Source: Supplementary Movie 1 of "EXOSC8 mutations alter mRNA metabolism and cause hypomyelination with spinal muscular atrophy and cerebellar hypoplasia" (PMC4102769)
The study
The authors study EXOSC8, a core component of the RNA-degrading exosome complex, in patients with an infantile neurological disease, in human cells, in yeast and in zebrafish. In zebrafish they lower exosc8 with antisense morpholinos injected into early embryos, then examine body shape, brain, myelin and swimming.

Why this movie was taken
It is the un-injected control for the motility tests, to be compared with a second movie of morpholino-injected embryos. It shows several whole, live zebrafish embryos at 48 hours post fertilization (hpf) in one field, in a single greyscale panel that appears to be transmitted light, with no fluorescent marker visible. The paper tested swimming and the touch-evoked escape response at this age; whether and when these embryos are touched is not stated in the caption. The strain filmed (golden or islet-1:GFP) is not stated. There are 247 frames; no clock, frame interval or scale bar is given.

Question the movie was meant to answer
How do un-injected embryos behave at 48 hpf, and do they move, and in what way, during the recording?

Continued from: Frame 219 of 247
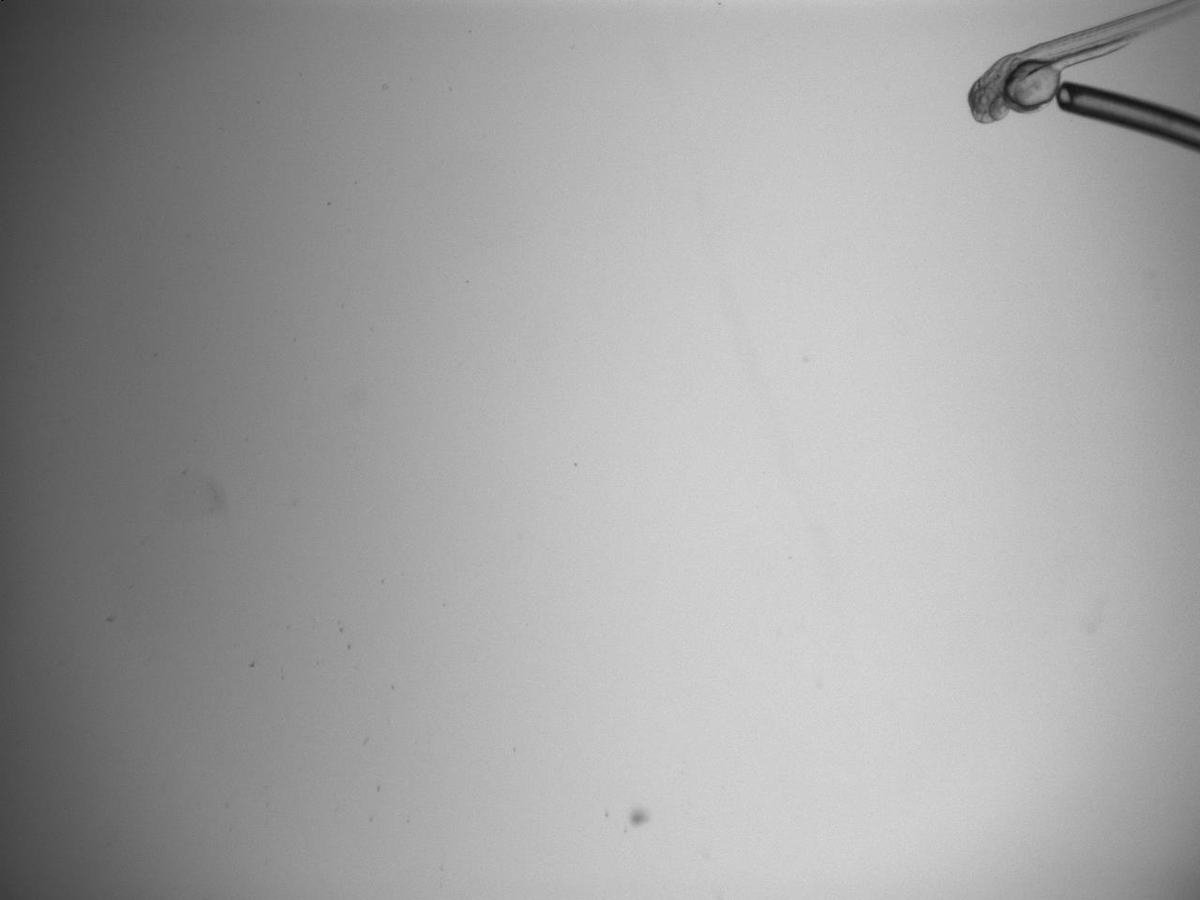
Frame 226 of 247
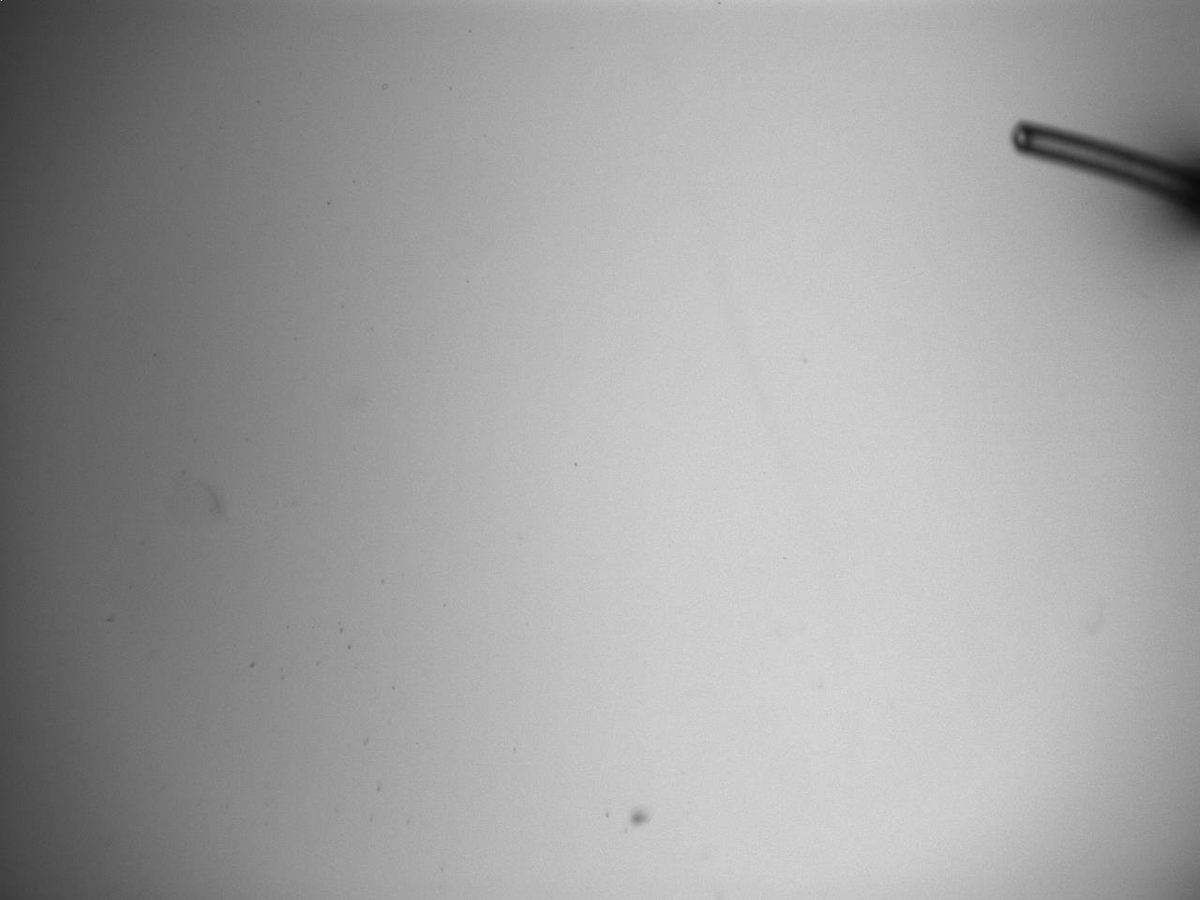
The visiting embryo's escape circuit now fires, answering the open question from the last note. The fish stays still as the probe backs off its yolk and returns, its sharply focused tip now over the yolk-trunk junction and then across the trunk. One frame later it has swung round by roughly 90 degrees and its yolk has moved at least two-thirds of a body length. Its head end is already outside the view, the tail trailing, and it is gone in the next frame. The probe could not have pushed it that way, because the fish ended up well behind the tip, beside the shaft.

Such a large reorientation fits a C-bend followed by propulsive strokes, though the bend itself was missed. The renewed contact near the trunk probably dented the skin enough to excite Rohon-Beard neurons, whereas the soft yolk had yielded. This makes lasting habituation unlikely. The fish that had needed repeated contact have thus escaped too, and the field is empty.

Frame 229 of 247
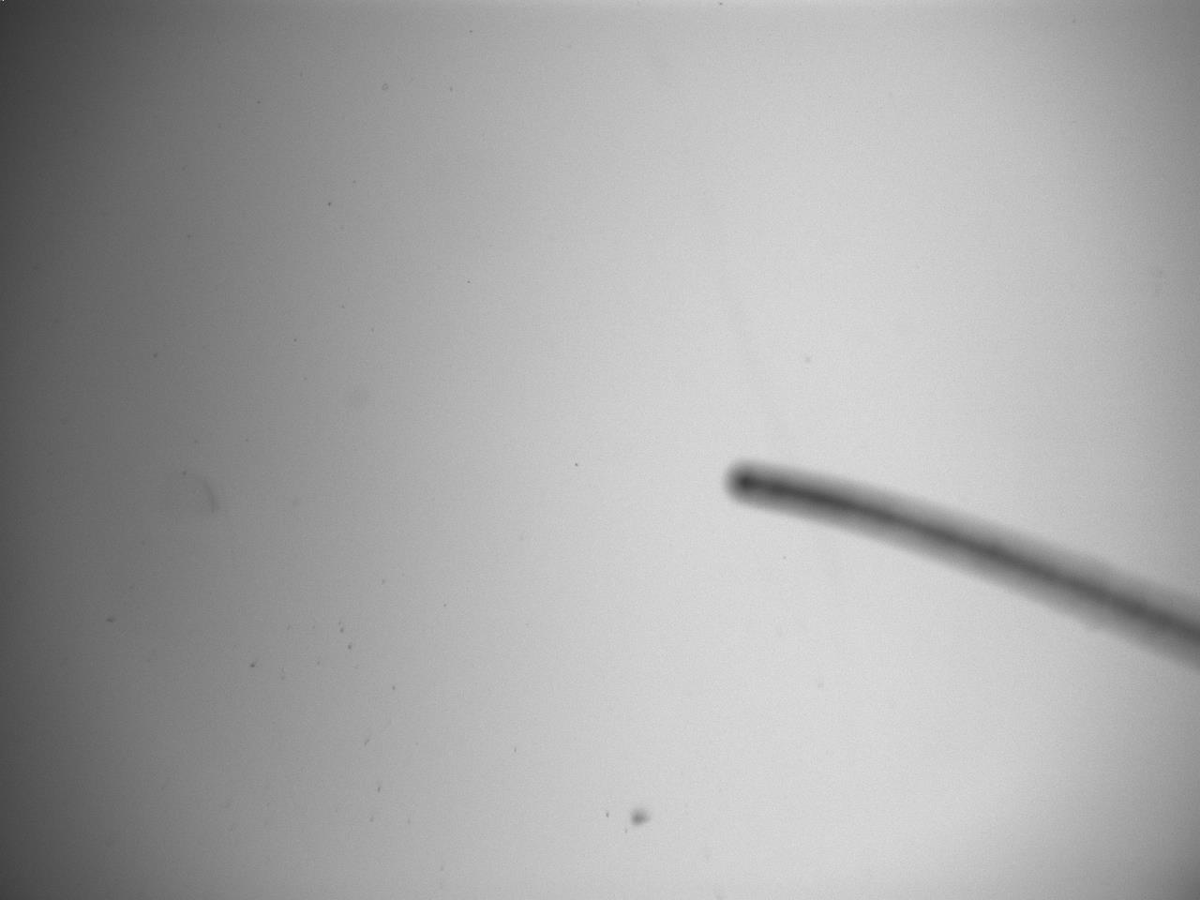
No embryo is in view, so the touch circuit is not being tested here. The last fish to escape has not drifted or swum back during these three frames. That is consistent with its swim having carried it clear of the stimulus, which is the purpose of the reflex, but what it does outside the view, and how long its motor circuit stays active, cannot be judged.

The probe's withdrawal does support how earlier responses were read. The dark meniscus slides down to near the tip and then vanishes, leaving the whole probe evenly blurred as it lifts out of the water. An evenly blurred probe without a meniscus is therefore probably in air, where it cannot dent the skin and excite Rohon-Beard or trigeminal endings. This strengthens the view that the embryos' stillness under the blurred probe early in the movie reflected absent touch, not a failed reflex.

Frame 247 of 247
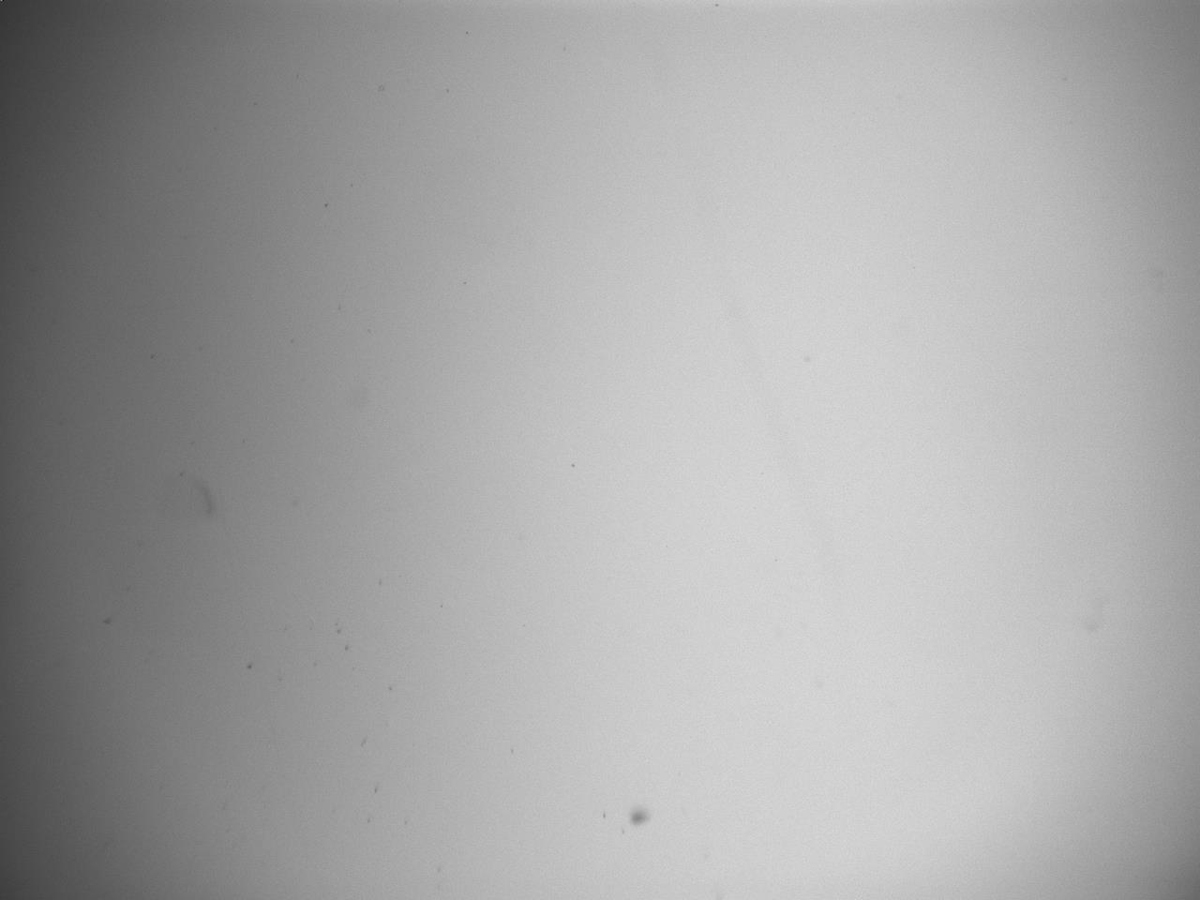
The escaped embryos stay away: the probe is gone within the first few frames and no fish drifts or swims back before the movie ends. With little spontaneous swimming expected at this age, they have probably finished their bouts and come to rest elsewhere, though any activity outside the view is invisible.

Across the recording, all four original whole embryos bent and swam after probe contact. Three left the field in one bout; the fourth made a short bout first and fled only after further touches. A visiting fish, perhaps one of them returning, also escaped, and another swam straight across the field. These un-injected embryos therefore rest for long periods but can turn touch into propulsive swimming, so the chain from skin sensory neurons through central motor circuits to muscle works; how much the hindbrain contributes is not shown. In other zebrafish work, myelination is only beginning around this age, so this escape probably needs little mature myelin. A weaker response in morpholino-injected embryos would thus not by itself point to myelin. The bends are caught in only one to three blurred frames, and the frame interval and touch strength are unknown, which prevents judging latency or true speed.

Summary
At 48 hpf, un-injected embryos rest until touch recruits an escape circuit. From other zebrafish work, Rohon-Beard or trigeminal neurons sense skin deformation and excite spinal and hindbrain motor circuits, and trunk muscle contracts in alternation to propel the fish. Four whole embryos and one tail are motionless at first (frame 1), and stay so while a blurred probe, probably above the water, passes over one of them (frame 32). Focused contact is then followed by visible bends and exit: the first embryo throws an S-bend (55) and is gone a frame later, the second curls away and swims off (80–81), and the third turns from a touch on its yolk (100–101). The partly visible fish leaves at 121 while the probe is out of view, probably near it. The fourth makes a short bout of bends after yolk contact (151–153), then glides, drifts or is pushed with little bending (154–176). Renewed trunk contact is followed by a roughly 100-degree bend and fast exit (184–186). Another embryo swims straight across the field (199–201). A visiting embryo is pushed at its yolk (219) and escapes after contact nearer the trunk (223). The field then stays empty to 247.

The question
The movie answers its main point clearly: un-injected embryos do move, mostly in brief bouts of propulsive swimming after touch, separated by long rests. Rest shows in frames 1–54; bends and departures after contact at 55, 80–81, 100–101, 151–153, 184 and 223. Swimming is fast and fairly straight, at 1.0–1.2 body lengths per frame in three fish (80–81, 183–184, 199–201). Not every contact worked: the fourth embryo tolerated sharp probe contact (136–150) before its first bout and several more touches before fleeing. No clearly spontaneous swim is seen; the untouched departures (121, 199) happened with the probe out of view on the same side. Unknown frame interval, uneven touches and a small field prevent measuring latency, true speed or swim duration. In the companion movie, thirteen morpholino-injected embryos, most of them curved, are in view at both its start and its end; its caption says they circle, twitch or are paralysed, so leaving the field is the contrast.

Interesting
First, responsiveness varied. The fourth embryo answered once with a short bout (151–153), then yielded to several contacts (163–176) before fleeing. Weak skin deformation, brief refractoriness or habituation could explain this. In other work a robust turn needs input from several Rohon-Beard neurons together (PMC4904276), which fits gentle touches failing. I am confident of the variation but not its cause; calibrated touches at set intervals, with calcium imaging of Rohon-Beard and Mauthner neurons, would separate these.

Second, contact site may matter. The visitor yielded to yolk pushing (219) but escaped after contact near the trunk (223), perhaps because soft yolk absorbs force or innervation differs. Confidence is low, since the third and fourth embryos bent after yolk contact. Equal-force touches at mapped sites, with sensory endings labelled, would test it.

Third, swimming seems to work before balance does. Embryos rest on their sides, roll and tip steeply (164), yet can flee. Immature vestibular control, an uninflated swim bladder and dense yolk could contribute. I am fairly sure of the poor posture, less of its cause. Tracking roll in high-speed side views from 48 to 120 hpf, with and without swim bladder inflation, would help.

